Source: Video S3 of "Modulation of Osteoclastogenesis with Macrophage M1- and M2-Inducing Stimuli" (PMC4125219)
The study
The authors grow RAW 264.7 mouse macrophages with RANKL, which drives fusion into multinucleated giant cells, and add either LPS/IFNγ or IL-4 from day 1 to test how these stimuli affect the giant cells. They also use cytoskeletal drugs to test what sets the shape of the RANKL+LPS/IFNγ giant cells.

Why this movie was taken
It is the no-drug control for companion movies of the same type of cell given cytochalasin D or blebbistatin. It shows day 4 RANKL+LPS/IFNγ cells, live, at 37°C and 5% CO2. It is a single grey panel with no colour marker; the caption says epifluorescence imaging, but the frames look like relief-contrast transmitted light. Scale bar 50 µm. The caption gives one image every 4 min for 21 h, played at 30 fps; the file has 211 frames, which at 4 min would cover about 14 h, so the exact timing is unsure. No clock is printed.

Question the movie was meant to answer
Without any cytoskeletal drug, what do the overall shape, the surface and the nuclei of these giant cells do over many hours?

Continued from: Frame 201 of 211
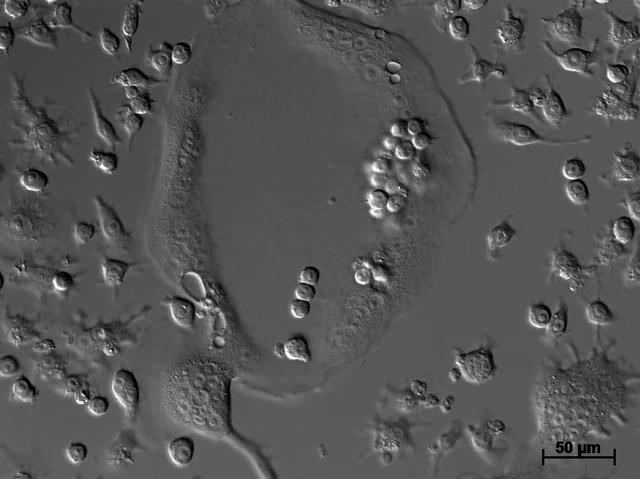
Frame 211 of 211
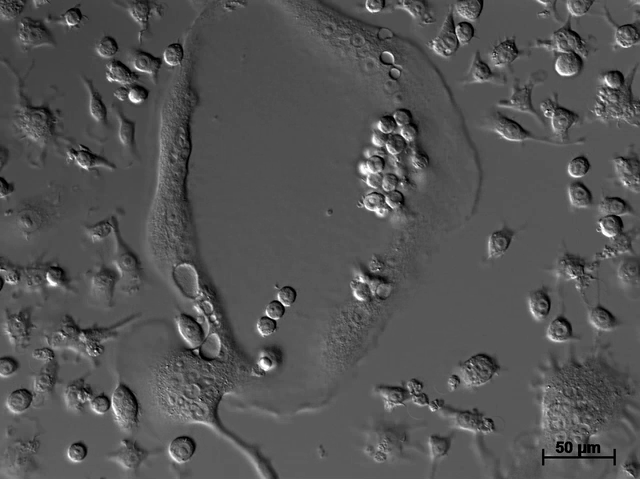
The giant cell ends the movie still spread, but raising its flank opposite the cable side into a compact ridge again. The granular band narrows by roughly 10 µm and gains a sharp inner border, mostly after frame 204, while its outer edge hardly moves. The bottom lamella advances about 10 µm and the heap-side rim about 5 µm, so local contraction and protrusion still coexist.

On the ridge-side flank, two vacuole compartments become one elongated body by frame 203, which rounds to about 15 × 20 µm; this is good evidence for vacuole merging. A macrophage elongates beside it without losing its boundary. The neighbouring syncytium's granular cytoplasm now meets the giant's with no clear border, possibly overlap or early fusion.

The trio and the bright body move about 20-25 µm toward that flank, but the heap only 5-7 µm, so surface transport remains uneven. Without drugs, this giant cell thus keeps remodelling its edge, surface and vacuoles without collapsing, and its nuclei stay in peripheral groups.

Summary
This giant cell behaves as a persistently spread but restless syncytium (times at 4 min per frame, the interval printed on the clocks of both companion movies; multiply by 1.5 if this film spans 21 h). It began thin and rounded, with some nuclear groups well inside the margin. By about 2 h (frame 31), its edge bowed inward between corners, probably where actomyosin tension pulled between adhesions. At about 3-4 h (frames 42-64), a neighbour with two or more nuclei very probably fused with it: their border vanished, granular cytoplasm fanned in, and the nuclei settled inside one outline. From about 4-5 h (frames 64-79), granular cytoplasm and nuclei concentrated around a flat, nearly organelle-free centre. By 10 h (frame 154) they formed an irregular band, whose flank opposite the old cable narrowed into a ridge by 14 h (frame 211). Corners sharpened and let go while lamellae advanced elsewhere, so the cell redistributed its spread area without collapsing. From just under 4 h (frame 56), clear vacuole-like compartments filled, collapsed and sometimes merged. Round cells remained as passengers, repeatedly changing direction. Other macrophages touched and left, and one outside probably divided (frames 142-150). A neighbouring syncytium met the giant's cytoplasm without a clear border at the end.

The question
The movie answers this partly. Shape is clearest: the drug-free cell stays broadly spread while its margin continually retracts and extends (frames 1, 31, 64, 154, 211). The surface is less certain. Passenger cells move together at times, reverse and sometimes diverge (frames 20-79, 104-211), suggesting changing cortical flow, but their attachment is not shown. Nuclei move from scattered groups, some interior, toward the periphery, mainly by frames 64-79. "Stay in peripheral groups" therefore applies only afterwards. They often lag the margin but sometimes move with it (frames 104, 154, 184). Without labels, individual nuclei are hard to follow, and this control alone cannot assign roles to actin or myosin II.

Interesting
1. The vacuole-like compartments fill slowly, collapse within one or two intervals to a crumpled remnant, and refill or merge (frames 120-123, 145-154, 166-203). Two about 120 µm apart emptied one interval apart (frames 167-168), but other collapses were not shared. This could reflect macropinocytic filling and discharge. I am fairly confident about cycling and merging, but not the fluid's source. Fluorescent dextran, a membrane dye and a macropinocytosis inhibitor would test it.

2. The cytoplasm separates into a nucleus-rich band around a flat centre (frames 64-211). The centre could be a thin cell sheet, a giant vacuole or a hole over bare substrate. To about frame 165 it carries about twice the fine texture of the dish outside, which argues against a hole; by the end the two cannot be told apart. In the cytochalasin D companion, a similar centre shrank by about 4 h and filled with granular cytoplasm by about 13 h, so actin may keep it clear. Membrane and nuclear labels with confocal sectioning would distinguish these, and nocodazole would test microtubule involvement.

3. Clusters of round cells stay with the giant throughout, despite its large edge movements, whereas one granular body crossed it and left (frames 36-52). The clusters could be dying cells tethered to its surface, live fusion partners or captured prey. Retention is clear for the heap and trio; their identity and depth are unknown. Viability and annexin V staining, differently labelled cell populations and confocal imaging would separate these.

